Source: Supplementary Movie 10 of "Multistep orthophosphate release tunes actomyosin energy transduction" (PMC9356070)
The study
The authors ask how release of phosphate from myosin II relates to its force-generating structural change, the powerstroke. They combine modelling, single-molecule fluorescence and high-speed atomic force microscopy (hs-AFM) of purified proteins.

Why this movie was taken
It is one of the raw hs-AFM recordings used to follow the orientation of the myosin lever arm relative to actin. Rabbit skeletal muscle heavy meromyosin (HMM, two-headed myosin fragment) is bound to actin filaments on a lipid bilayer over mica. There is no fluorescent label; the orange scale shows surface height, brighter being higher. Three recordings run side by side, each with its own clock and scale bar (length not stated here). The third is cited as an example of HMM on a single actin filament, as opposed to heads bridging two filaments. Panels stay black once their recording ends. The clock runs from 0.3 to 57.3 s, 0.3 s per frame. The nucleotide condition is not given in the available text; ADP is likely but unsure.

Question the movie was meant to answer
How do actin-bound myosin heads and their lever arms sit on the filaments, and does their position or orientation change over time?

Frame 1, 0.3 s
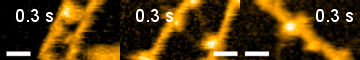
Each heavy meromyosin (HMM) molecule is a myosin II fragment with two heads joined at a short coiled-coil tail. Each head has a motor domain that binds actin and splits ATP, and a lever arm stiffened by light chains. In the normal cycle, a head carrying ADP and phosphate attaches to actin, releases phosphate and swings its lever, then loses ADP and stays tightly bound until new ATP detaches it. The experiment asks how attached heads and levers sit on actin and whether they shift. Which nucleotide occupies them is uncertain; ADP would favour long-lived, post-stroke binding.

At the start, HMM already appears to be bound in all three recordings, because compact masses stand taller than the actin filaments beneath them. In the first, protein spans the gap between two nearly parallel filaments, with its tallest part on one of them, as expected if the heads of one or more HMM molecules bridge both. In the second, a tall mass sits against the flank of one of two well-separated filaments, and a smaller bulge on the other may be another molecule. In the third, the mass lies on a single filament, so both heads could share that track. Individual levers cannot be traced confidently here, and one frame cannot show stroke direction.

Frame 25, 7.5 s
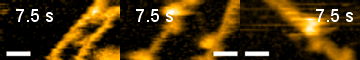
Bound HMM holds on to actin throughout these 7 s, but one of its parts is lost. In the third recording, a lobe that reaches across to one flank of the single filament, flickering out for single frames at 2.4 and 5.1 s, is gone from 6.6 to 7.2 s, while the tall mass on the other flank keeps its height. A head or lever has probably come loose or become too mobile to image while its partner stays bound; a scan streak through the lobe at 6.6 s means the tip could have knocked it.

With saturating ATP, skeletal heads detach within milliseconds, so this persistence fits ADP-bound or nucleotide-free heads, although two heads rebinding in turn could also keep a molecule in place.

In the second, the flank-bound mass remains but is somewhat lower from about 5.4 s, while a taller feature appears beside the bulge on the other filament. Levers or heads may have reoriented, or another molecule may have bound.

In the first, protein joins the two filaments at two levels. The pair stays put to 7.2 s and seems to lean over at 7.5 s, but the displacement grows steadily along the scan, as whole-field drift during one scan would produce. The lean is therefore not actin bending and does not test the cross-links. The third recording's sideways move at 7.5 s is probably drift too.

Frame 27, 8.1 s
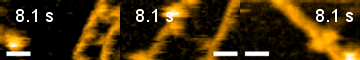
The clearest change is in the second recording, where the compact mass on the flank of one filament loses its height within one 0.3 s frame, at 7.8 s, and leaves only a low, streaky trace through 8.1 s. The molecule has probably let go with at least one head and become mobile, or left altogether; being knocked by the tip is also possible. HMM on the other filament stays put, so release is local to one molecule.

In the first recording, HMM still joins the filament pair at two levels, and the pair stands at its earlier slant again. The whole field has moved sideways by more than the scale bar, which carries the old neighbouring patch out of view and brings in another tall mass that is not clearly bound to actin. The cross-links have simply travelled with their filaments.

In the third, the field has also moved, and the bound mass keeps about the same distance from the next mass along the filament, so it is probably the same molecule rather than one that slid. It is now lower, and lobes lie on both sides of the actin. The flank lobe lost by 6.6 s has thus probably returned, as expected if a loose head or lever settled across the track again.

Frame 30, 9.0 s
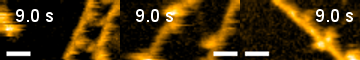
The second recording now shows HMM compact again on the filament flank where height was lost. It stays low and smeared through 8.7 s, then stands up as a rounded mass at 9.0 s. This weakens the earlier suggestion that the molecule had left altogether. More likely one head kept hold, or a tail tethered it nearby, while the rest flickered too fast to image before settling or rebinding; a new molecule landing at the same place is less likely but possible.

In the third, the bound mass resolves into separate peaks on and beside the single filament from 8.4 s and keeps that layout to 9.0 s. Two heads sharing one track would look like this, although sharper imaging may simply reveal an existing arrangement. No lever swing can be assigned.

In the first, protein still joins the filaments at two levels. The pair appears to shift sideways only because the whole field slides and the filaments lie at a slant, so the links are not being strained. The tall mass beside the pair remains separate from actin.

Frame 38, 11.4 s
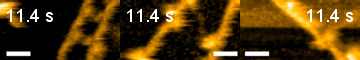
HMM stays bound at the same actin sites through these 2.4 s, with only brief mobility. In the second recording, the molecule on the filament flank smears and loses height again at 9.9 s, then is compact in the same place by 10.2 s and stays so to 11.4 s. A second return to one spot makes a newly landed molecule less likely. Probably one head stays attached while the other head or the levers fluctuate faster than the scan, though brief tip disturbance could look the same.

In the third, the two peaks merge into a broader mass that keeps its place on the single filament, with a lobe to one side, clearest at 10.5 s. A flexible head or lever could produce this, but the height baseline jumps between scan lines, so neither a swing nor new binding farther up the filament can be claimed.

In the first, protein still joins the filament pair at two levels as the pair drifts slightly, so the cross-links hold.

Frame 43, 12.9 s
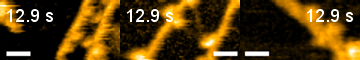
HMM keeps its hold on actin in all three recordings, with no detachment or lasting change of orientation over these 1.5 s. In the second, the molecule on the filament flank, which had twice smeared out, now stays compact and tall from 11.7 to 12.9 s. It has probably settled with both heads or levers steadier, though nothing here shows which nucleotide state does this. A faint, low strand runs from near it toward the other filament; this might be a flexible tail, but it is too weak to assign.

In the third, the side lobe on the single filament changes outline from frame to frame without moving along actin, so thermal wobble of a head or lever is likelier than a stroke. The tall stretch farther up the filament vanished with the baseline offset, which argues against new binding there.

In the first, both cross-links persist between the filaments.

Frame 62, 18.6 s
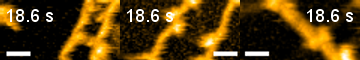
HMM stays bound on all three actin arrangements for nearly 6 s more, and what varies is the mobility of its parts. In the second recording, the flank-bound molecule that had twice smeared out now keeps its height throughout, so it does seem to have settled. At 14.4-15.0 s a faint, low strand runs from it across the gap to the bulge on the facing filament. It could be a flexible tail, or part of a head or lever, reaching between molecules, but it is too weak to assign.

That bulge changes more. From about 15.6 s it gathers into one compact peak on the flank facing the gap, smears low at 17.7-18.0 s, and is compact in the same place by 18.3 s. Recovery at one spot again suggests a lasting attachment with a flexible remainder, although tip disturbance remains possible.

In the third, the field drifts and the bound mass travels with its single filament. The broad mass resolves by 16.8 s into lobes on opposite sides, blurs at 17.7 s, then shows the same layout at 18.6 s. Two heads or levers flanking one track would fit; the alternation looks like wobble or changing image sharpness, not a directed stroke.

In the first, both cross-links persist, the lower one now a distinct bridge.

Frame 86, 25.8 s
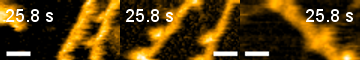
The HMM in the second recording makes its first lasting change of position. The molecule that had gathered into a compact peak on one filament, facing the gap, is still there at 20.1 s; by 20.4 s that flank is bare and a similar mass stands on the opposite flank of the same filament, slightly farther along, where it stays to 25.8 s. Probably the same molecule crossed over within a single 0.3 s frame, either pivoting about one bound head or releasing and rebinding nearby; a second molecule could instead have replaced it. A powerstroke swings a lever along the actin axis, so a jump to the other flank is not evidence of one.

The HMM on the facing filament, which smeared and recovered earlier, keeps its site; it loses height briefly at 20.7 s and is compact again at 21.0 s, so it too still has a mobile part.

In the third, both lobes persist to 22.2 s, one shrinks at 23.4 s, and the broad mass returns, consistent with a flexible part on an anchored molecule.

In the first, the tall mass low on one filament is lost at 22.2 s and, apart from a brief streaked frame, does not come back, and the lower bridge thins, so some HMM there may have released or become mobile, while the upper link holds.

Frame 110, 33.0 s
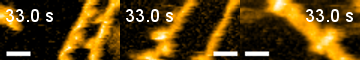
The second recording shows HMM leaving actin and, in the same frame, HMM appearing on the facing filament. One filament keeps its side-bound molecule through 31.5 s, but at 31.8 s the site is bare, and it is still bare at 33.0 s. At 31.8 s a second peak stands on the other filament, on the flank facing the vacated site, next to the molecule already there, and it remains at 33.0 s. Loss and gain fall within one 0.3 s frame, as would happen if the released molecule had reached across, perhaps with one head catching the neighbouring filament before the other let go. No crossing is visible, so release and a new arrival remain possible, and nucleotide exchange, strain or the tip could each have freed it.

The actin looks straighter once its mass has gone, but its outer edge, which the mass does not cover, has about the same curve before and after. The apparent kink was therefore mostly the outline of the bound HMM, and the frames do not show heads bending actin.

In the third, HMM stays anchored while its lobes sharpen and blur, ending as a mass lying across the single filament. In the first, both cross-links hold.

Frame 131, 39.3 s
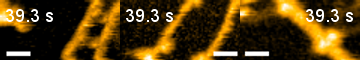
The second recording shows another release from one filament with a gain on its neighbour. The filament holds two molecules side by side through 35.4 s. At 35.7 s the older one, on the flank away from the gap, is gone; the newcomer that faced the gap stays to 39.3 s. In the same frame a low mass appears on the facing flank of the other filament, near the site vacated earlier, and lasts to 37.2 s but is gone by 37.5 s. At 35.7-36.0 s a faint strand of height crosses the gap between the remaining molecule and this low mass.

HMM may thus have spanned the two filaments briefly, with one head on each or a tail trailing across, before the weaker attachment let go. The timing and the strand strengthen the idea that molecules pass or reach between filaments, but the strand is too faint to identify, and exchange with solution or tip disturbance remain possible. It also does not explain which molecule was lost, since the strand leads from the one that stayed.

In the third, the two lobes blur and sharpen again across the same stretch of actin, with no lasting reorientation. In the first, both cross-links persist as the field drifts.

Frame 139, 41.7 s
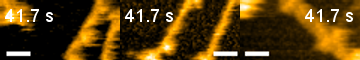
HMM in the first recording loses its lower cross-link between the actin filaments. Protein still spans the gap at 40.2 s, but by 40.5 s one end has come off and a mass remains against the opposite filament. That mass stands taller by 41.4 s, with streaks reaching into the gap and no steady bridge back by 41.7 s. The simplest reading is that one head released while its partner held, leaving the freed head and lever to fluctuate faster than the scan or to bind the same filament. Nucleotide exchange or strain across the bridge could have freed it, as could the tip. The filaments do not spring apart, probably because the upper link and the bilayer still hold them.

In the second, HMM keeps its site on one filament, becoming taller and more compact, while the other filament stays bare. In the third, the two lobes remain resolvable at 40.5 s, then blur as the height baseline shifts, so no lever swing can be inferred.

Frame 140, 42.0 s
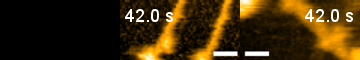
The first recording ends here, so its blank panel says nothing about HMM release. At its last view, protein still spanned the filaments at the upper level, while the lower mass remained against one filament. Whether the freed end would have rebound, or the whole molecule would have let go, is therefore unknown.

In the second, HMM keeps its site while the whole field starts to slide. Both filaments appear to stand steeper, but this is what slanted filaments look like when the field drifts during one scan, so neither actin nor its bound heads need have moved. The bound mass stays on the same flank and looks lower and broader than the compact peak at 41.7 s. A mobile head or lever on an anchored molecule could do this within 0.3 s, but so could scan distortion; it is not evidence of a powerstroke.

In the third, the mass stays across its single filament, with no clear change in lever orientation.

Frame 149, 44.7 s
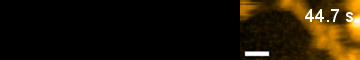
HMM stays on actin in the second recording while the whole field moves, so most of the change is not binding or release. Both filaments move in parallel after 42.0 s, bringing further stretches into view; the tall masses on their flanks were already partly visible at the edge and need not be new arrivals. On one filament, the mass and the smaller bulge farther along keep roughly the same separation to 44.1 s. Both filaments seem to bend and lean at 42.9 s, but drift within that one scan accounts for it, so it is not evidence that heads bend actin. Both masses look lower around 43.8-44.1 s without leaving, as mobile levers or poorer tip tracking would give. The recording ends before 44.7 s, so their later fate is unknown.

In the third, HMM remains across the single filament with blurred lobes. A much taller mass appears beside it at 42.3 s and persists at the edge of the view. The field has barely shifted, so drift alone does not bring it in; a protein cluster has probably landed or moved there, but it is not clearly bound to this filament. It also resets the height display, so the dimmer actin and HMM have not lost height.

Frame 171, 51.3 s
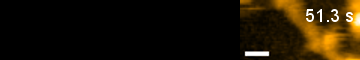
HMM stays anchored to the single actin filament in the remaining recording, but the balance between its two lobes changes late in the interval. Through 49.8 s the lobes, one over the actin and one on its flank, have similar heights and drift slightly with the filament, so both heads or levers probably keep the same general arrangement. At 50.1 s the flank lobe rises within one frame, and it stays the taller to 51.3 s, broadening along the actin. The lobe over actin keeps about its earlier height and only looks faint by comparison.

So one part of the molecule has changed while the other holds. One guess is that a lever or head on the flank has tilted up from the bilayer. Another protein settling on top, or a change in tip tracking, could also raise it. The change is in height on the flank, with no clear swing along the actin axis, so it cannot be called a powerstroke.

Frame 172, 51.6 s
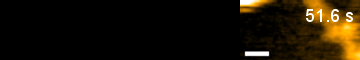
HMM stays bound to its single actin filament through an abrupt shift of the whole field. Actin and its bound mass move together in the same direction within 0.3 s. The tall mass beside the filament goes out of view and another appears at the opposite edge, as drift alone would produce, so neither counts as release or new binding.

The bound HMM still spreads across the filament. Its tallest part remains on the flank that rose at 50.1 s, and the lower lobe is visible toward the other side. That arrangement therefore survives the shift, which fits two heads sharing one track, one with its lever or head standing higher. A jump this large also makes outlines less reliable, and the filament offers no fixed reference for lever angle here, so no swing along actin can be claimed.

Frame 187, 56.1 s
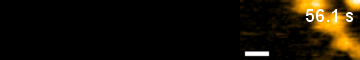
Before the next jump, the HMM followed so far shows two distinct peaks across its actin filament at 51.9-52.2 s, the flank one taller, as two heads or levers on one track would. The field then shifts again by 52.5 s. The best match puts this molecule and its neighbour farther up the visible actin, near the edge, so the taller two-lobed mass seen next has come newly into view and is not the molecule followed earlier.

This new mass has one lobe over the actin and another to its side, and holds to 54.0 s. A streaked frame at 54.3 s precedes the loss of most height over the actin by 54.6 s, and the side lobe is gone at 55.2 s. In that same frame a mass farther up the filament, already present, becomes broader and taller, and stays so to 56.1 s. The separate mass nearby keeps its place, so field drift does not explain it.

Loss in two stages would fit two heads detaching in turn, though the streak suggests the tip may have helped. The molecule may have rebound farther up, or another may have landed there. Because the masses are evenly spaced, the filament sliding by one spacing would look similar. None of this is a lever swing.

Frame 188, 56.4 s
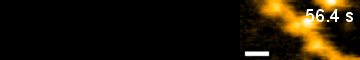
HMM stays on its actin filament through another abrupt shift of the whole field, so nothing here counts as release or new binding. Within 0.3 s the filament, its tall masses and the separate mass beside it all move the same way. Three masses keep their order along the actin, which suggests attached molecules travelling with their track. More of the filament's far stretch simply comes into view.

The middle mass now looks taller, with two peaks close together, one toward each side of the filament. Two heads or levers of one HMM could give this, but adjacent molecules could too, and the clock label covers part of it. The filament also slants more and its masses look slightly farther apart, probably because the field moved while it was being scanned, so no lever angle can be read.

The masses sit at nearly even intervals, so after a jump like this one can be mistaken for its neighbour, and only the separate mass beside the filament gives a landmark.

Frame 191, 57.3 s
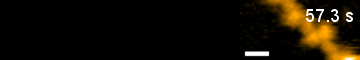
HMM keeps its place on the single filament to the end, but the molecule lower on the visible actin changes shape. After another field shift carries filament and masses together by 56.7 s, that molecule is one compact, tall peak on one flank. By 57.0 s a second lobe stands on the opposite flank, and the pair still lies across the actin at 57.3 s. The filament hardly moves meanwhile, so drift does not easily explain it. A previously mobile head or lever has probably settled across the track, although a second molecule could have landed, and two frames cannot establish stability.

The middle mass no longer shows a clear double peak, so that arrangement was brief or a scan artefact. Actin and HMM dim together as a taller mass enters at the edge, suggesting a rescaled height display rather than levers lying down.

Overall, these recordings show long-lived attachment with flexible parts and occasional apparent release or relocation. None of the changes followed here can be assigned to a directed lever swing.

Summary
HMM carries two actin-binding heads, each with a lever arm, joined by a short flexible tail. One head can therefore hold actin while its partner stays mobile, binds the same filament or reaches a neighbour.

In the first recording, HMM apparently bridged two filaments at two levels. The pair's apparent lean at 7.5 s was field drift during one scan. The lower link came off one filament at about 40.5 s; the upper one lasted until the final view at 41.7 s.

In the second, a flank-bound molecule on one filament smeared and recovered (7.8-9.0 and 9.9-10.2 s), then stayed until 31.5 s. A different molecule, on the facing filament, switched flanks between 20.1 and 20.4 s. At 31.8 s the first site emptied as a second peak appeared on the facing filament. At 35.7 s that filament lost its older molecule as a low mass returned opposite, until 37.2 s.

In the third, HMM stayed on one filament, its lobes resolving and blurring. One lobe was lost at 6.6-7.2 s and probably back by 8.1 s, and the flank lobe rose at 50.1 s. After the jump at 52.5 s a different two-lobed mass was lost in stages by 55.2 s. A two-lobed mass lay across actin at 57.0-57.3 s.

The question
The movie answers this partly. HMM position is fairly clear: apparent bridges between two filaments (0.3, 11.4 and 39.3 s), masses on filament flanks (second recording, 0.3 and 11.4 s), and lobes across a single filament (39.3 and 57.3 s). Most sites persist for many seconds, and the clearest changes are switches within one 0.3 s frame (20.4, 31.8, 35.7 and 40.5 s).

Orientation is not answered clearly. Lobes change height and outline, most evidently at 6.6, 50.1 and 57.0 s, but individual levers and actin polarity cannot be read. Wobble, rebinding, drift and tip effects remain alternatives, so neither a powerstroke nor its absence is shown.

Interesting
First, the molecule that smeared and recovered at one site (7.8-10.2 s) may have been held by one head while the rest fluctuated. I am moderately confident of the recovery, less of its cause. Comparing single-headed S1 with HMM at several tip forces would test this.

Second, a loss on one filament twice fell in the same 0.3 s frame as a gain on the other (31.8 and 35.7 s), and a faint strand crossed the gap at 35.7-36.0 s. HMM might reach or transfer between filaments through its second head. Confidence is low to moderate: the strand is near the noise, and at 35.7 s it led from the molecule that stayed. Faster scanning, sparse HMM and varied filament spacing could separate transfer from solution exchange.

Third, actin looks kinked beside bound masses, but the filament's free edge curved about as much before as after the release at 31.8 s, and leaning frames (7.5, 42.0 and 42.9 s) fit scan-time drift. Heads bending actin is therefore not supported here. Measuring the free edge over many releases, with reversed scan direction and bare actin as controls, would test it properly.

